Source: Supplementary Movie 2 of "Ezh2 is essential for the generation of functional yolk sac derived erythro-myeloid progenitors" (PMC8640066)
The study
The authors ask what Ezh2, the enzyme of polycomb repressive complex 2 that trimethylates histone H3K27, does in blood formation in the mouse yolk sac (YS). They study erythro-myeloid progenitors (EMPs), which arise from hemogenic endothelium. In Tie2-Ezh2-KO embryos, Tie2-Cre deletes the Ezh2 SET domain from the endothelial stage onwards.

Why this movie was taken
To follow live the behaviour of mutant EMPs in culture; Supplementary Movie 1 is the wild-type counterpart. EMPs (KIT+ CD41+ CD16/32+) were sorted by FACS from E10.5 Tie2-Ezh2-KO yolk sacs, plated at hundreds of cells per well in 24- or 96-well plates, and imaged on an IncuCyte Zoom. Single panel, greyscale transmitted light, no fluorescent marker. The printed field is 1.70 x 1.27 mm; scale bar 300 µm. The printed clock runs from day 0, 0:00 to day 7, 2:30; the interval is not stated, but the frame count suggests about 30 min.

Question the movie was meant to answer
How do sorted Tie2-Ezh2-KO EMPs behave over about a week in culture, in number, division, shape and survival?

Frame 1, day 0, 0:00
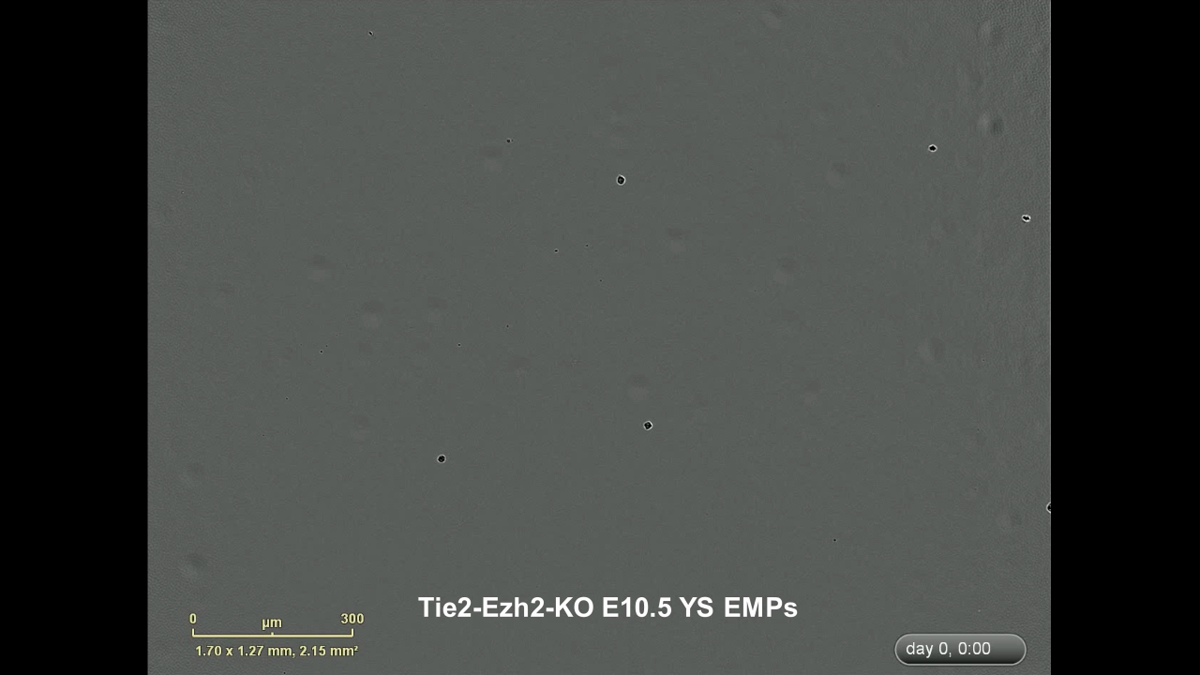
These are erythro-myeloid progenitors, the yolk-sac cells that bud from hemogenic endothelium and supply the embryo with red cells, megakaryocytes and myeloid cells before stem-cell-derived blood takes over. In normal EMPs, Kit ligand acting through KIT supports their proliferation (PMC6172468), while transcription factors steer daughters toward one lineage. PRC2, through Ezh2, places H3K27me3 on genes that should stay silent. Because Tie2-Cre removes the SET domain in the endothelium, these EMPs come from already mutant ancestors, and the mark has probably been diluted through earlier divisions, although Ezh1 could preserve some. Isolated from yolk-sac stroma and flow, they now reveal whether they can survive, divide and mature on their own; a defect could mean too little proliferation, death, or premature or skewed differentiation.

At the start, the progenitors sit singly and far apart, about six in the field including one cut by its edge, so later clusters could be traced to few founders. They are round, compact and refractile, roughly 18–20 µm across with their halos, without spreading or protrusions, as expected of freshly sorted, non-adherent progenitors. One near the field's edge is slightly elongated, possibly a doublet. The much smaller specks are probably debris. A single frame cannot show viability, and fate is unmarked.

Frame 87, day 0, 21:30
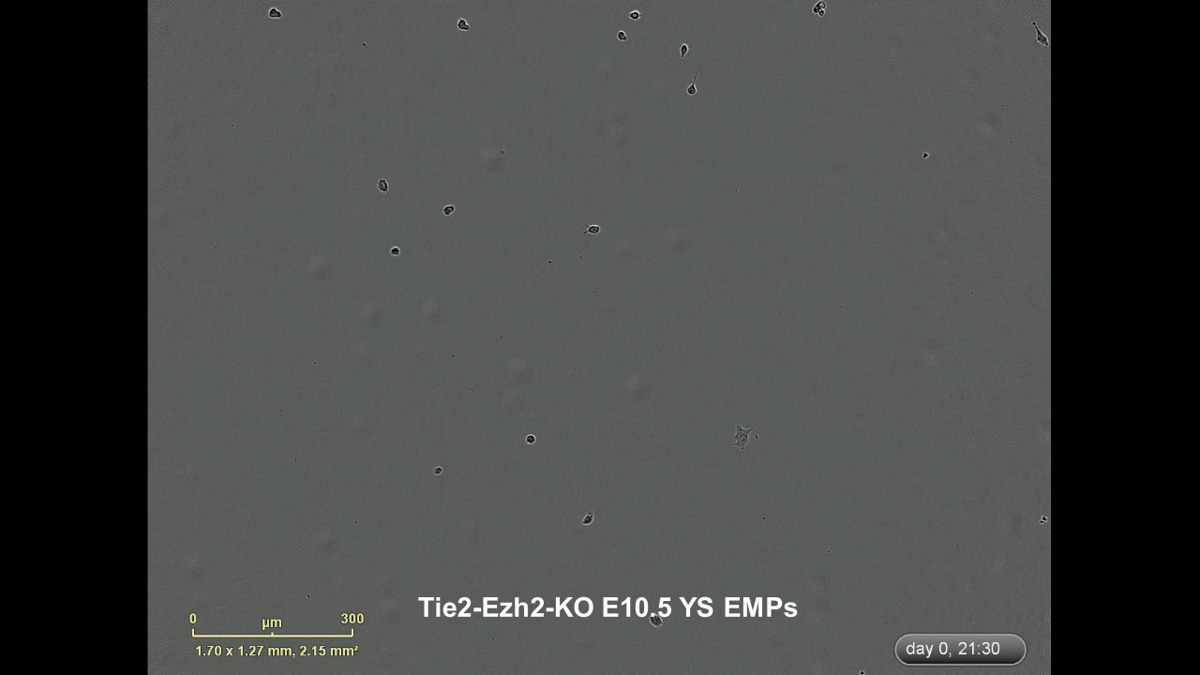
The mutant progenitors survive sorting, become motile and divide. One founder in the upper field is single until 3:30 and becomes two smaller, touching round cells by 4:00; the sisters stay together, then move apart by 9:00. A second founder, lower down, splits between 11:30 and 12:00, and its daughters separate within 90 minutes. Loss of Ezh2 therefore does not block cytokinesis. Field occupancy rises little for the first half day, then climbs to roughly 18 cells from about six, partly because cells also enter from outside; they roam so widely that most later cells cannot be assigned to a founder.

Shape changes too: several once-round cells are now larger and polarised, some with a trailing process, as in actin-driven crawling, and one near the field's centre has flattened with spiky protrusions. In normal EMP cultures such adhesion and spreading suggest early myeloid, macrophage-like maturation, but activation on plastic or a mast-cell or other fate remains possible.

Survival is not uniform. Two original cells barely moved and shrank, one almost to a speck, probably through death. In the wild-type movie about a dozen cells become about 20 by this time, so the mutant is not yet visibly slower.

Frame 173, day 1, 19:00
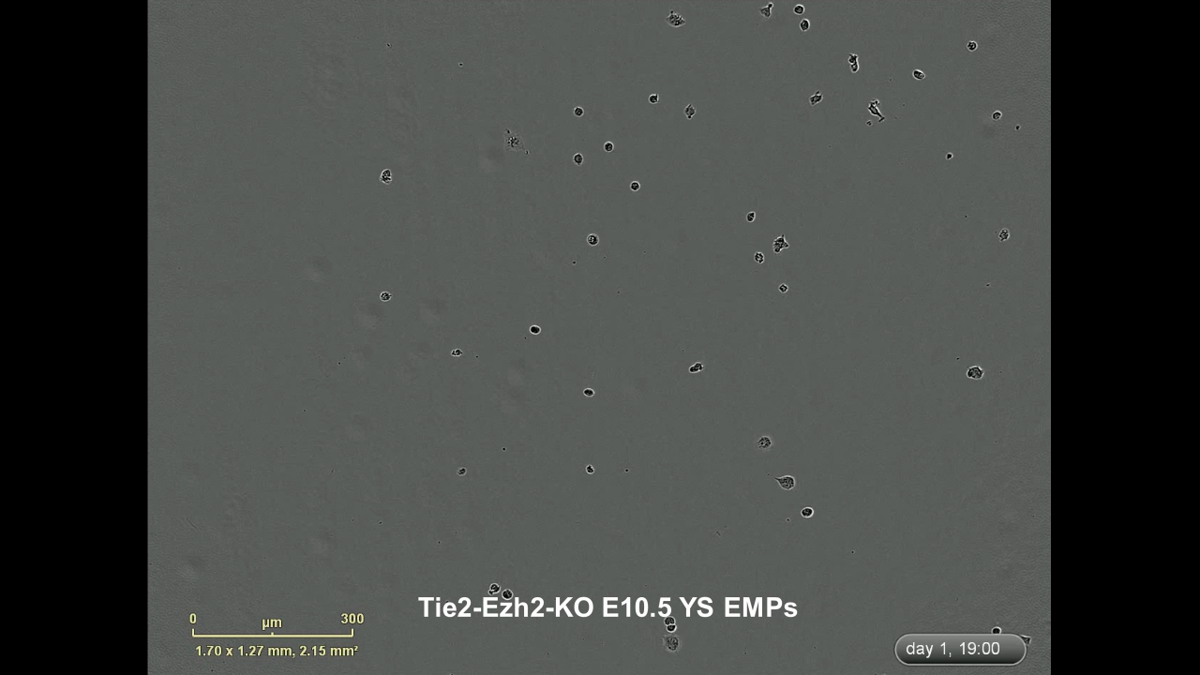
The mutant EMPs are dividing repeatedly, and even an adherent cell does so. The flat, spiky cell rounds up completely at day 1, 1:30; by 2:30 one half has respread beside a small round body, and by 3:30 two flat cells lie side by side and then stay nearly in place. Rounding for about half an hour followed by two respreading daughters is what mitosis of an attached cell looks like, so spreading here does not mean cell-cycle exit. Round cells also become equal pairs at 6:30, 7:30 and 13:00, and the 7:30 daughters crawl apart joined briefly by a thin strand. Occupancy roughly doubles, from about 18 to nearly 40 cells, although migration contributes. The wild-type field holds about 150 cells at this hour, so the mutant is now falling behind.

Loss begins as well. Between 11:00 and 11:30 one of the 6:30 daughters collapses to a small ragged body while its sister stays round, and a neighbouring oval cell breaks into lobes, probably by apoptosis. From about 12:00 many other cells become coarse-textured and ragged. This could be macrophage-like maturation, mast-cell granules, vacuoles or early apoptotic blebbing.

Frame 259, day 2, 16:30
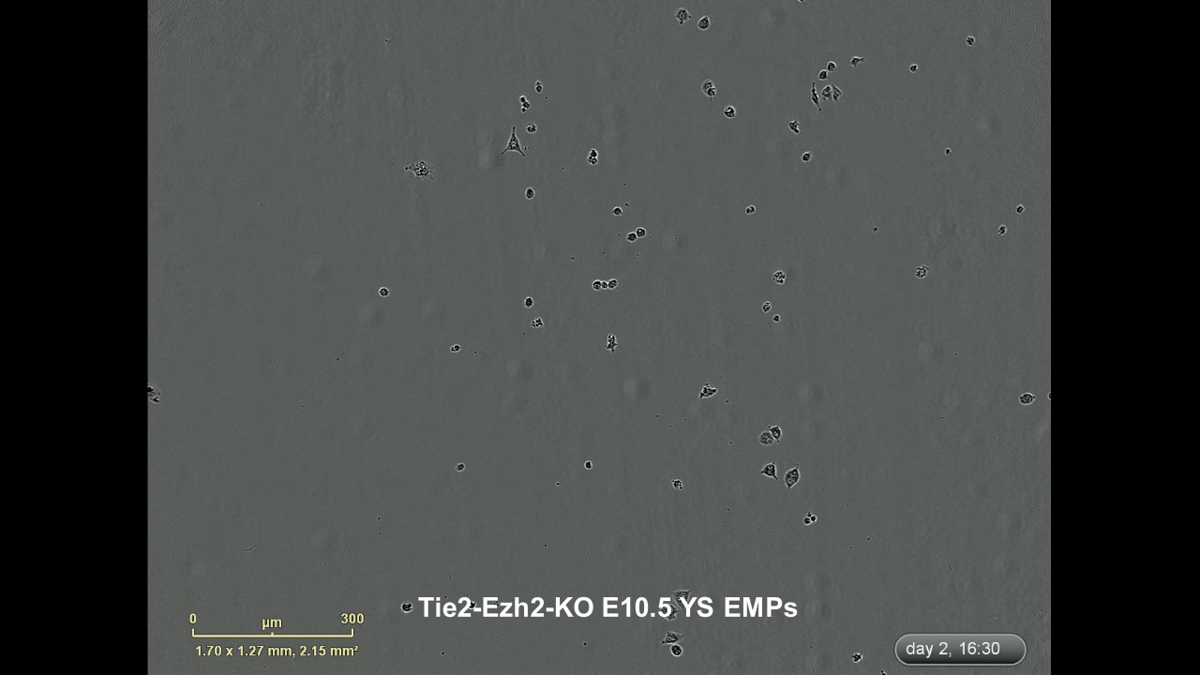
The mutant EMP culture is still expanding, but more slowly, because divisions continue while adherent and dying cells accumulate. Isolated round cells split into two equal bodies at day 2, 3:00, 11:00 and about 16:30; the first two pairs then move apart and persist for hours. Occupancy rises from nearly 40 bodies to roughly 55–60, about 1.5-fold in 21.5 hours, and several of these are compact remnants that barely move. The wild-type field holds about 500 cells by now, so the mutant shortfall is already large.

Division does not guarantee survival. One round cell below the lower-right flat group splits at day 1, 19:30–20:00, but from 22:00 its two daughters shed small pieces, lose volume and settle as a fixed three-part cluster, probably apoptotic. Death soon after division could therefore help to slow growth.

A subset stays spread: the flat group in the lower right persists to the present, and the spiky cell nearer the top becomes triangular with long, tapered corners. Such sustained adhesion and cytoskeletal remodelling fit macrophage-like maturation without proving it, and round cells nearby suggest it is asynchronous.

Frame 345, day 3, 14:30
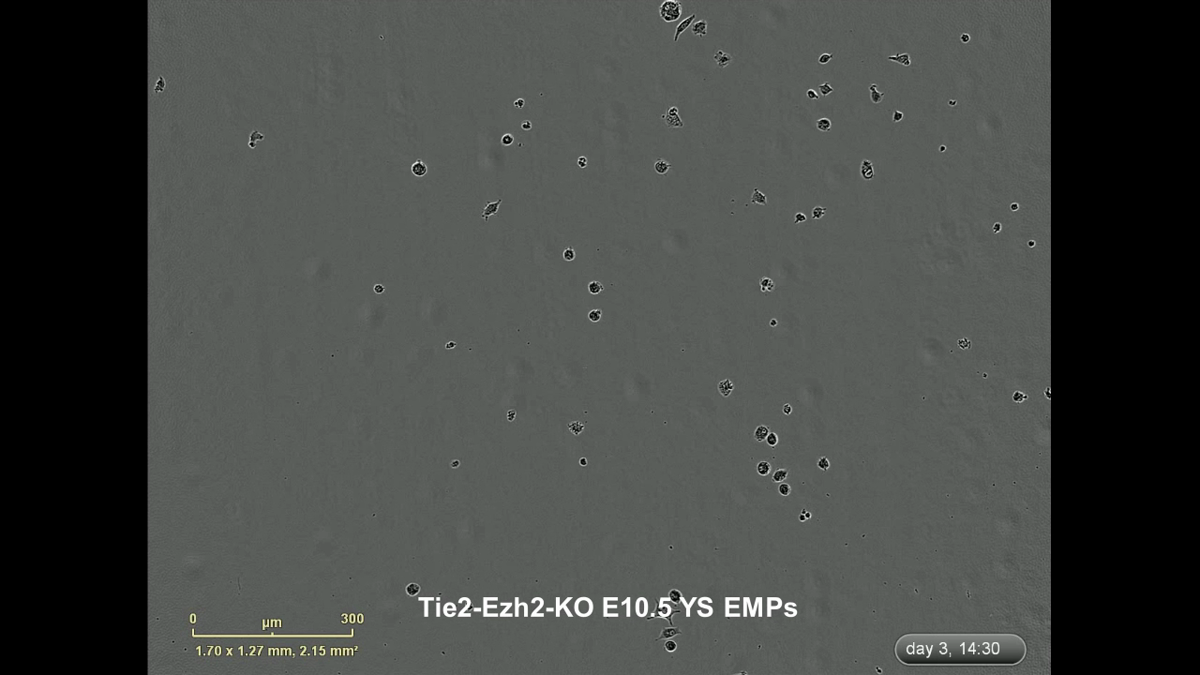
The mutant EMP culture has stopped gaining cells: about 60 bodies occupy the field, little changed over 22 hours, and at least ten are compact remnants. Division has not ceased. A large round cell in the upper field becomes two smaller touching cells between day 3, 7:30 and 8:00, and a neighbour to its side probably splits in the same half hour. New cells are thus offset by death, cell-cycle exit or emigration.

Adhesion proves reversible, so my earlier reading of lasting spreading was too strong. The triangular cell stays flat until about day 3, 8:00, retracts by 10:30, and is a round body at 14:30. Its formerly spiky neighbour rounds by 3:00 and stays undivided for the next 11 hours, far longer than mitotic rounding. The lower-right group mostly rounds without dispersing.

Between 1:00 and 2:00 a crawling cell reaches a stationary, lobed body in the mid-field and does not leave, so the two become one larger lobed mass. That fits a phagocyte meeting a dying cell, but simple sticking is possible.

At the top edge, a large granular cell becomes a round, vacuolated-looking body about 40 µm across, possibly a swollen macrophage, a megakaryocyte or a dying cell.

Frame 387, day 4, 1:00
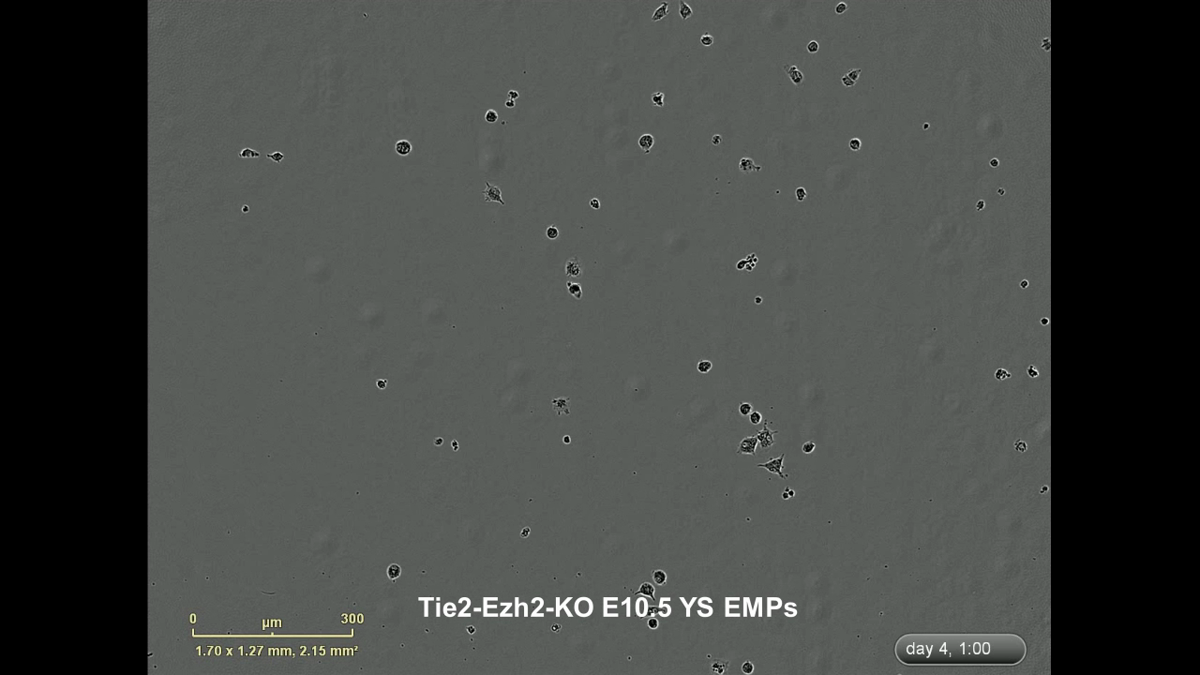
The mutant EMP culture stays stalled at about 60 bodies, and cells that can be followed are changing shape rather than multiplying. Several round cells, including the touching pair beside the lower-right flat group and two large isolated ones in the upper field, remain in place without visibly dividing for 10.5 hours. This suggests a cell-cycle delay or exit in at least a subset, as expected if differentiation replaces progenitor renewal.

Three cells in that lower-right group spread again, one into a tapered triangle, while a ragged cell above them rounds up by 23:30 without splitting. Rounding there was therefore not slow death, as I suggested earlier, but reversible de-adhesion, probably actin and integrin turnover in macrophage-like cells.

Nearby, a stationary lobed body becomes a larger, elongated cluster, either apoptotic blebbing or a phagocyte handling fragments. The large vacuolated cell's fate is unknown: a shift of the field moved it out of view.

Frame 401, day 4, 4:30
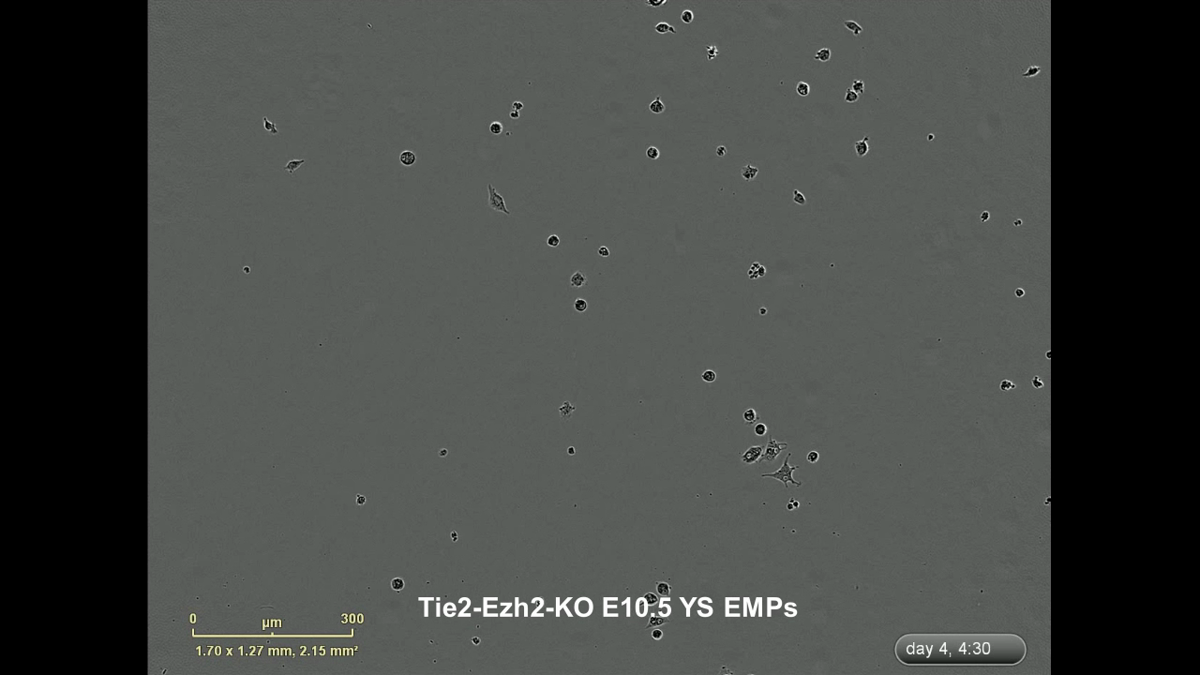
The mutant EMP culture remains stalled, while its living cells keep remodelling adhesion rather than multiplying. About 55 bodies remain, and followed round cells, including the pair beside the lower-right flat group, stay undivided. One ragged shape near the upper edge resolves into two touching bodies, but these had already met as two cells on day 3, so this is a loosening of contact and not a division.

Within 3.5 hours, the ragged cell in the upper left stretches into a tapered spindle, the triangular cell extends several long arms, and other irregular cells round up without splitting. Such opposite changes suggest actin and adhesion turnover in individual cells, consistent with macrophage-like maturation.

The elongated lobed cluster draws into a compact berry-like mass without scattering, leaving apoptosis and phagocytosis both possible.

My description of remnants as fixed was too general: several small bodies at lower left travel the same way, by roughly 100–200 µm, while large cells hardly move. They are probably detached, perhaps dead, and drifting in medium.

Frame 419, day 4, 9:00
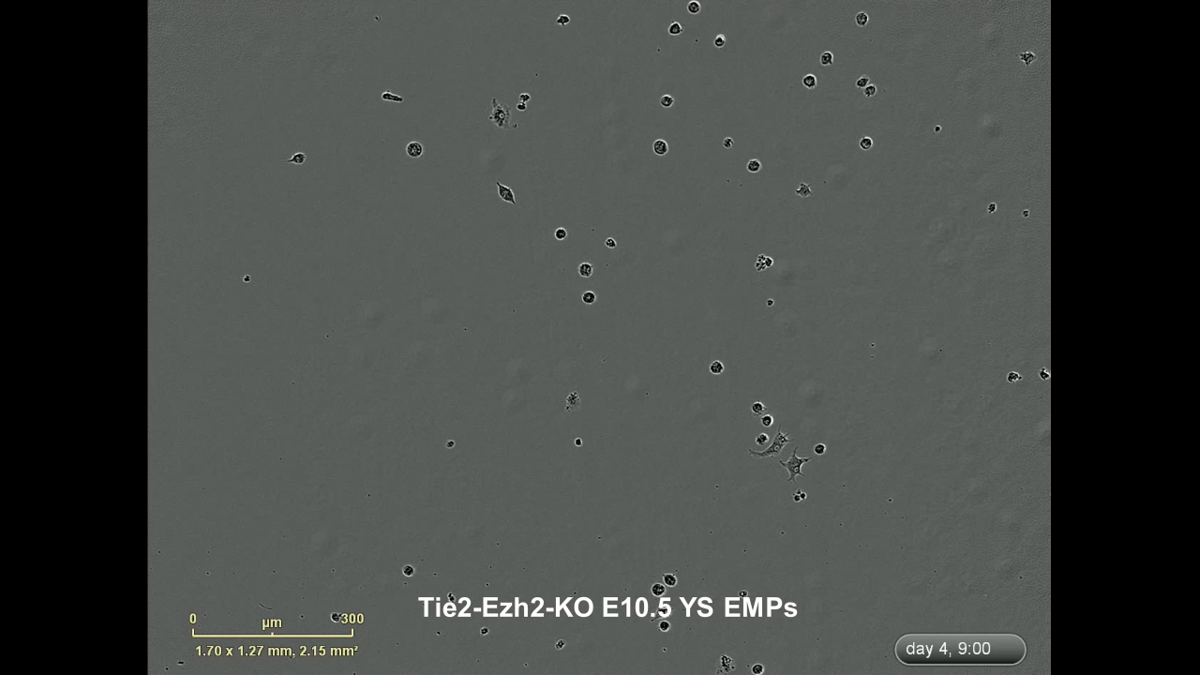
The mutant EMP culture remains stalled at about 55 bodies with no clear division, and its living cells put their activity into motility and adhesion. A once-ragged cell in the upper left stays nearly in place until 6:30, then appears to travel some 200 µm by 9:00, ending as a smooth rod. Such speed, if this is one cell, suggests amoeboid crawling as in other myeloid cells, and argues against moribund rounding.

Beside the small doublet nearby, a round cell spreads abruptly by 8:30, with a ragged fringe, while the neighbouring spindle shortens to a round body with a tail. In the lower-right group, the oval cell rounds without splitting as its neighbour extends a long arm. These opposite responses within hours fit cell-by-cell actin and adhesion turnover in macrophage-like cells, though shape cannot fix lineage.

The berry-like mass neither disperses nor shrinks, leaving its fate open. Two small bodies at lower left keep drifting together past stationary cells, supporting loose, probably dead remnants.

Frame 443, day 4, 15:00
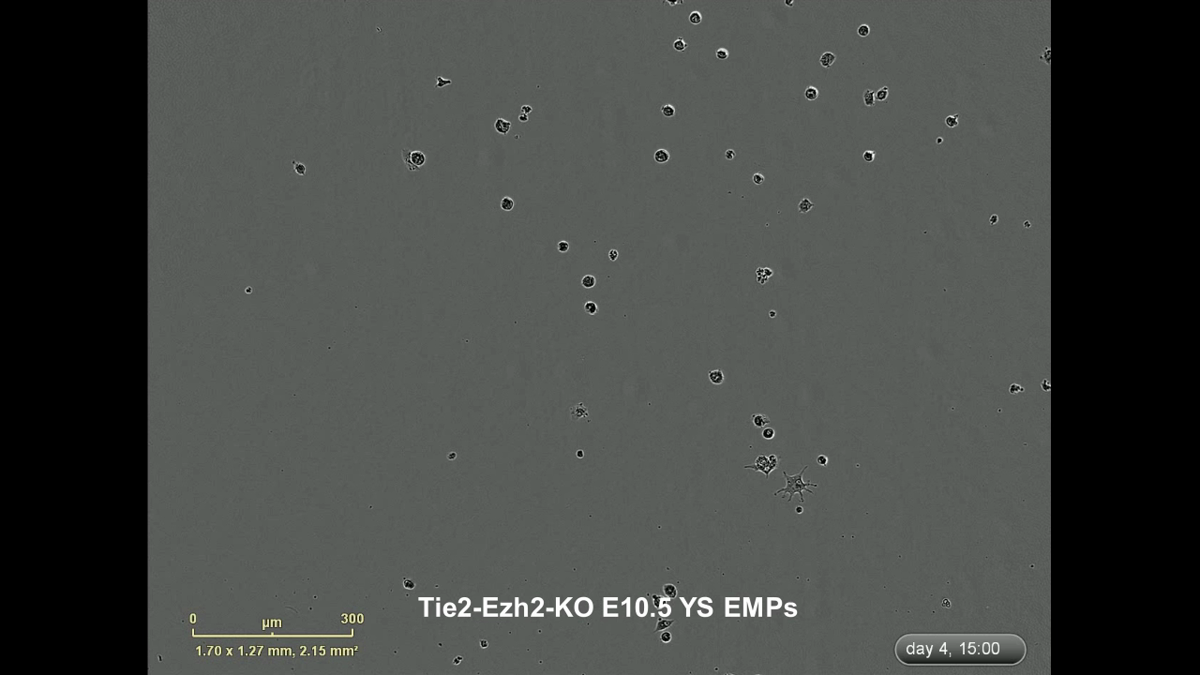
The mutant EMP culture shows no clear proliferation: about 50 bodies remain, and some survivors now appear to take up dying neighbours. In the lower-right group, the oval cell that had rounded breaks into bright lobes by 9:30 and lies against the end of its flat neighbour by 10:00. By 12:00 a round, granular body sits within the flat cell's outline, and the two remain one lobed, spiky cell at 15:00. Beside it, the stellate cell extends an arm that touches the fixed three-part cluster at 12:30; by 13:00 only one of its parts is left. Both events fit phagocytic clearance and so support macrophage-like function, but membrane closure is not resolved and a fragment may have detached.

Reversible spreading continues elsewhere. A round cell left of the upper ragged cell becomes a tapered spindle and rounds again by 13:00 without splitting, and the spindle below the upper-left doublet also rounds undivided. This timescale suits myeloid-like actin and adhesion turnover better than mitosis.

The upper-left rod-shaped cell apparently crawls to the large round cell by 11:00, stays beside it for about two hours, then leaves as an irregular, branched cell by 15:00, although identity is inferred.

